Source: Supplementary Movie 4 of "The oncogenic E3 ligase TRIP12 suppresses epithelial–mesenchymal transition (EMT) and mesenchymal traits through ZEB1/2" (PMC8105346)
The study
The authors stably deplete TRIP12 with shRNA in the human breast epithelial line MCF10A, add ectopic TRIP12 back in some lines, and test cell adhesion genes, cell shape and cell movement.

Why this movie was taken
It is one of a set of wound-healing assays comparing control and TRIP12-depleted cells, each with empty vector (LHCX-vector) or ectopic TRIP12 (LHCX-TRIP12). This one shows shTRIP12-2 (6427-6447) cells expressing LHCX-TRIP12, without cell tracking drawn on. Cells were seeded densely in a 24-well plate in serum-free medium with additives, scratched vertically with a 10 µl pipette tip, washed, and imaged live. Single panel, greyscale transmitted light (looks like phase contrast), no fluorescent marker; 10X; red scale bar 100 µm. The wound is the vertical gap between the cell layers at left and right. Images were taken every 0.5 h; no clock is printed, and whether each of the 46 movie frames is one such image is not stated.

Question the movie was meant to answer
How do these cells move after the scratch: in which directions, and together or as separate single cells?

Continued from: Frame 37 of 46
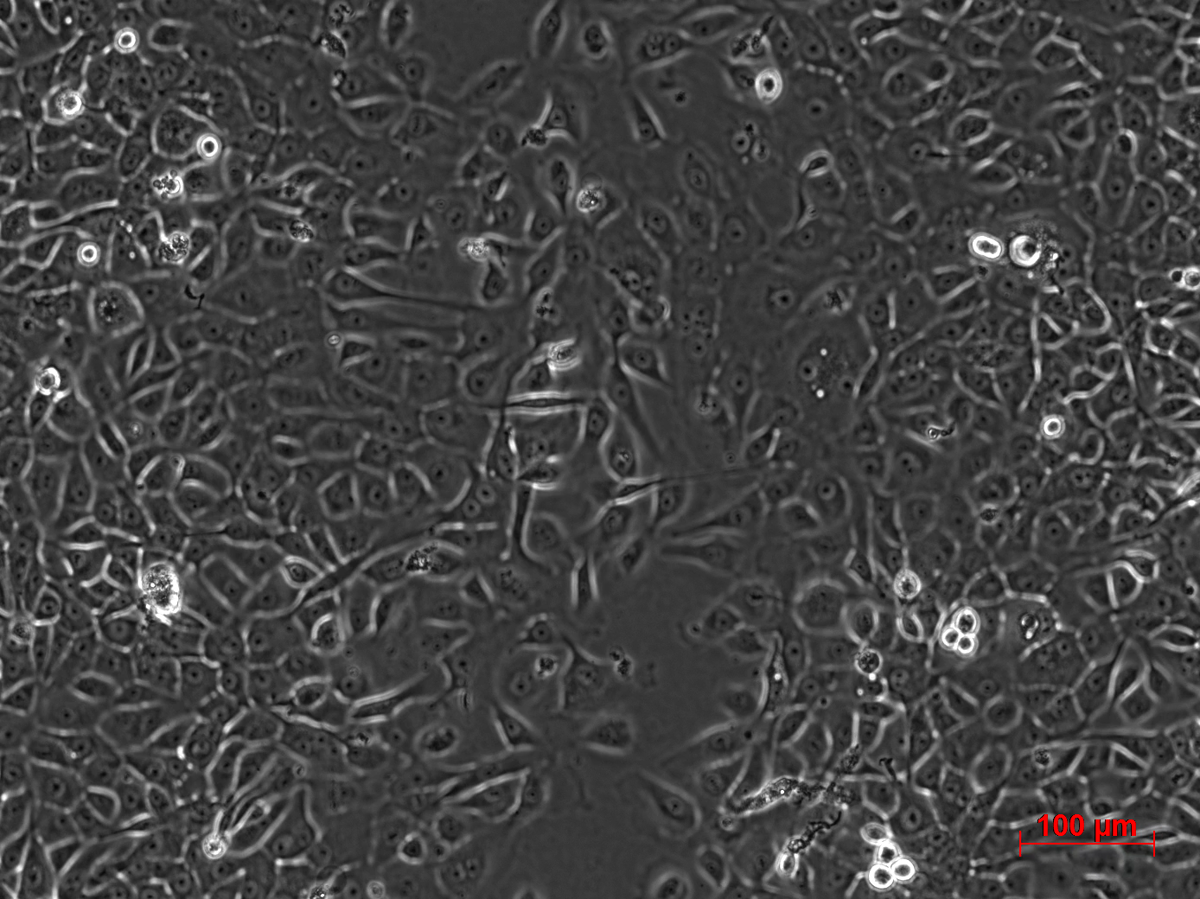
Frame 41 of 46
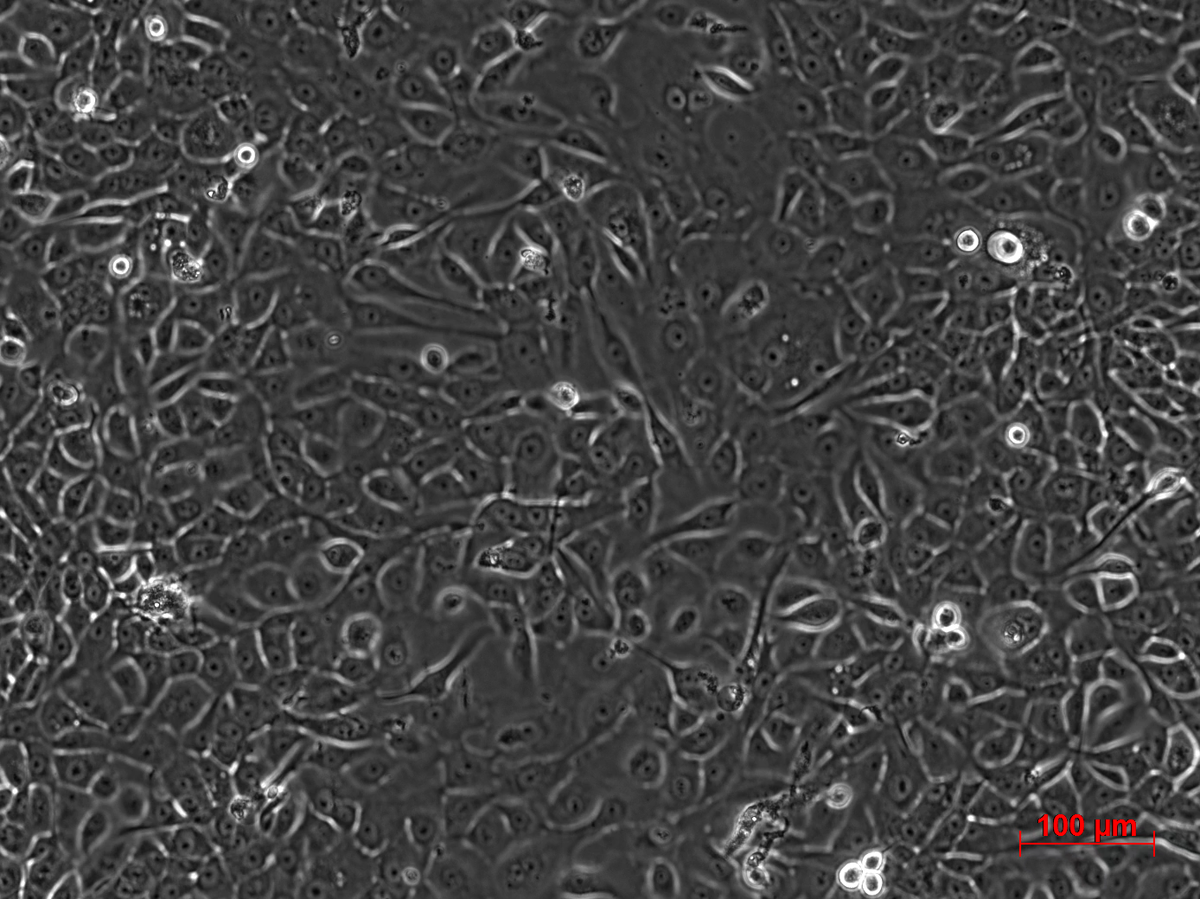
The two sheets have fused along most of the wound, with one small opening, less than about 100 µm across, left below the bridge. That opening now lies nearer the left sheet than the earlier gap did: cells from the loose left group apparently crossed to meet the right-hand cells, uncovering substrate behind them, and a pointed left edge cell now reaches into it. Near the bottom, broad flat cells cover the gap, and the upper opening has filled too, although phase contrast can miss thin lamellae.

The sheets still push inward: round passengers behind both margins moved another 10–30 µm toward each other. A cell in the left sheet and another deep in the right briefly rounded up, then flattened, consistent with division adding cells.

The seam remains unsettled. Some bridge cells have spread flat, but others remain long and spindle-shaped, so contact has joined the sheets before cells there regained polygonal packing, probably because junctions are still maturing under tension.

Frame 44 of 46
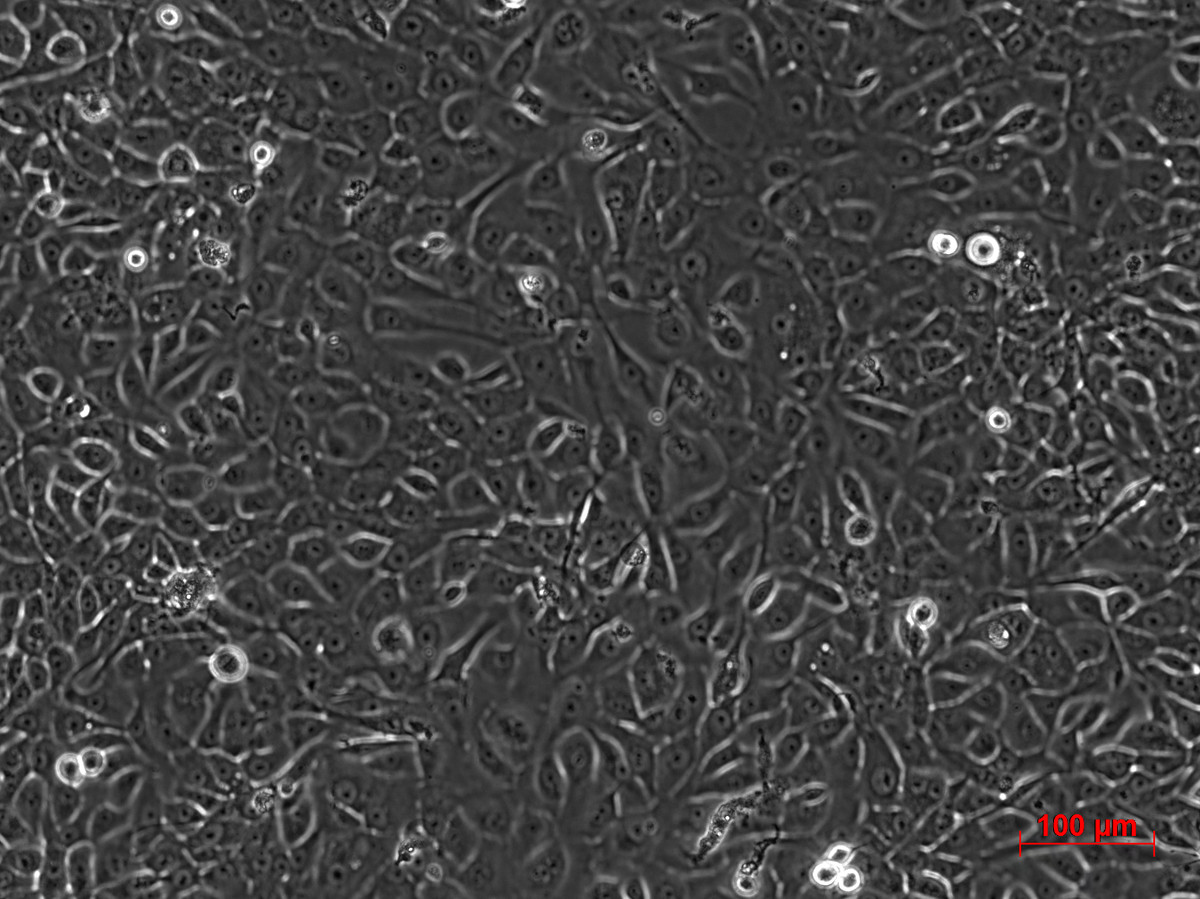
The two sheets have now closed over the last clear opening. The broad, flat cells bordering it spread across the space below the bridge, and I can no longer identify bare substrate there, though very thin lamellae are hard to tell from it in phase contrast.

Closure has not yet stopped the flow: bright round passengers on the left and right sheets moved another 10–20 µm toward each other, so the tissues are probably crowding into the seam. Contact inhibition seems to act slowly here, perhaps because contact between the fronts must mature before inward traction relaxes. Many cells at the seam now have nearer-polygonal outlines, but those in the bridge remain long and variously oriented. Small bodies on the seam shifted in different directions, without the shared inward drift seen farther back.

In the left sheet a cell rounded up and a bright doublet appeared nearby, while a doublet deep on the right disappeared, probably by flattening. Division may thus be adding cells, although outcomes are not traceable.

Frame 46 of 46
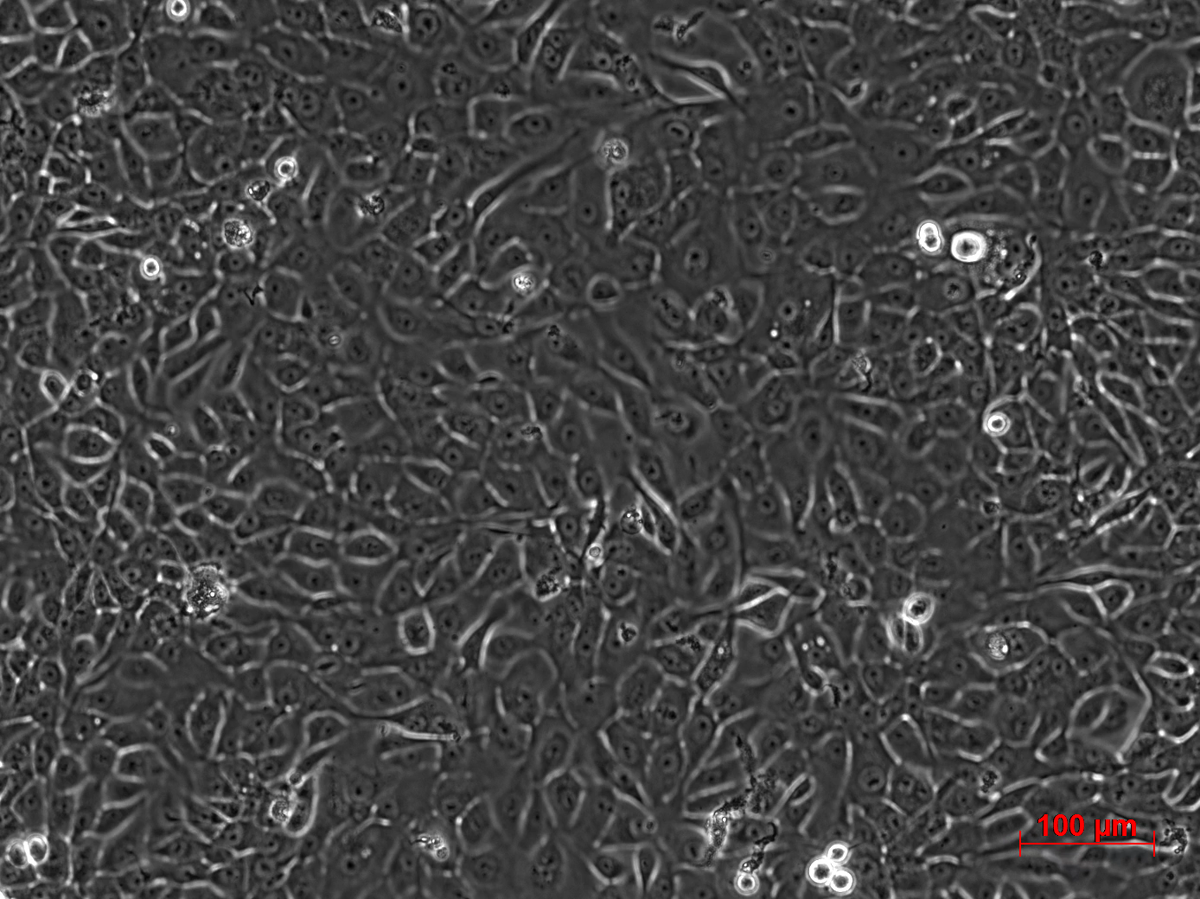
The sheets now form one continuous layer, but their inward flow has become lopsided. The left sheet has not slowed: its round passengers moved about 7–18 µm toward the seam, as fast as before. On the right the upper pair moved about 12 µm while the lower ones shifted less than 5 µm, so contact probably quiets movement region by region rather than everywhere at once. Crosswise cells on the bridge's left side have given way to more compact outlines as junctions presumably build, but spindles persist at its centre and upper part.

The left sheet's bright doublet and a nearby round cell flattened, while another cell rounded and flattened above them. This quick turnover fits division, though I cannot trace daughters. A new bright doublet near the left edge may have entered the field.

Across the movie, most cells advanced in connected groups toward the gap, while singles moved fast, changed direction and often rejoined a sheet, sometimes the opposite one. Whether restored TRIP12 favours this mixture needs the companion movies.

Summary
MCF10A sheets normally close a wound when edge cells protrude by actin growth, grip the substrate through integrins and pull neighbours through cadherin junctions, which in this line contain both E- and P-cadherin (PMC2910720); none of these molecules is visible here. Hours below assume one 0.5 h image per frame.

The gap began roughly 700 µm wide. By frame 3 (about 1 h) leaders pushed into it, and by frames 6–12 (2.5–5.5 h) followers advanced as the left sheet evened out and the right sent a stream obliquely outward. Between frames 13 and 18 (6–8.5 h) edge cells rounded and left the left sheet; by frames 23–28 (11–13.5 h) the right shed cells too. Some returned to their own sheet, and around frames 25–28 two apparently from the left crossed and joined the right front. The fronts first bridged by frame 31 (15 h), loose cells were drawn in, and the last clear opening closed by frame 44 (21.5 h). At frame 46 (22.5 h) the layer was continuous, though inward flow continued on the left while the lower right had nearly stopped, and spindle cells remained along the seam.

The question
This movie partly answers it. Most cells moved together, as connected but loosely organised groups heading into the gap, often obliquely or along the margin (frames 6–15 and 23). Single cells also separated, moved fast and changed direction, and several returned, crossed or joined the bridge (frames 13–31). Some kept going outward for a while, as in frame 25. Closure was therefore mainly collective, with a substantial wandering minority from both sheets; a few lone cells came from outside the field or settled in the gap.

The companion movies put this between the extremes. In both control movies the sheets advance as connected fingers with few loose cells; in the depleted line with empty vector many cells scatter singly. A rough count of isolated moving objects over frames 13–28 averages about 3 per frame in each control, 9 here and 16 in the depleted vector line. That fits partial restoration of cohesion by ectopic TRIP12, but it is one field per line, with different starting wounds, margins and debris, so it is suggestive only. Directional persistence needs full tracking and replicate fields, and some identities were lost between frames.

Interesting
First, tissue well behind the margins flowed inward: cells near the field edges were already moving toward the gap by frame 18, round passengers moved about 10–30 µm between late frames (37–46), and cells looked flatter than in frame 1. Closure probably draws on spreading and deep flow more than division. I am confident of the flow, less of its cause. Nuclear labelling, a proliferation block and traction microscopy would separate these.

Second, several cells rounded before detaching, then elongated and crawled (frames 13–28). This could mean mitotic or contractile loosening of adhesions. I am moderately sure of the sequence, unsure of the mechanism. Live E- and P-cadherin, histone and paxillin reporters, with ROCK inhibition, would test it.

Third, contact did not immediately stop movement: bridge cells kept reorienting after frame 31, and passengers still moved after the last clear opening closed at frame 44. Junctions may mature slowly under tension. I am fairly sure of the delay in this field. Longer imaging with cadherin reporters and laser cuts at the seam, compared across all lines, would test whether TRIP12 matters.

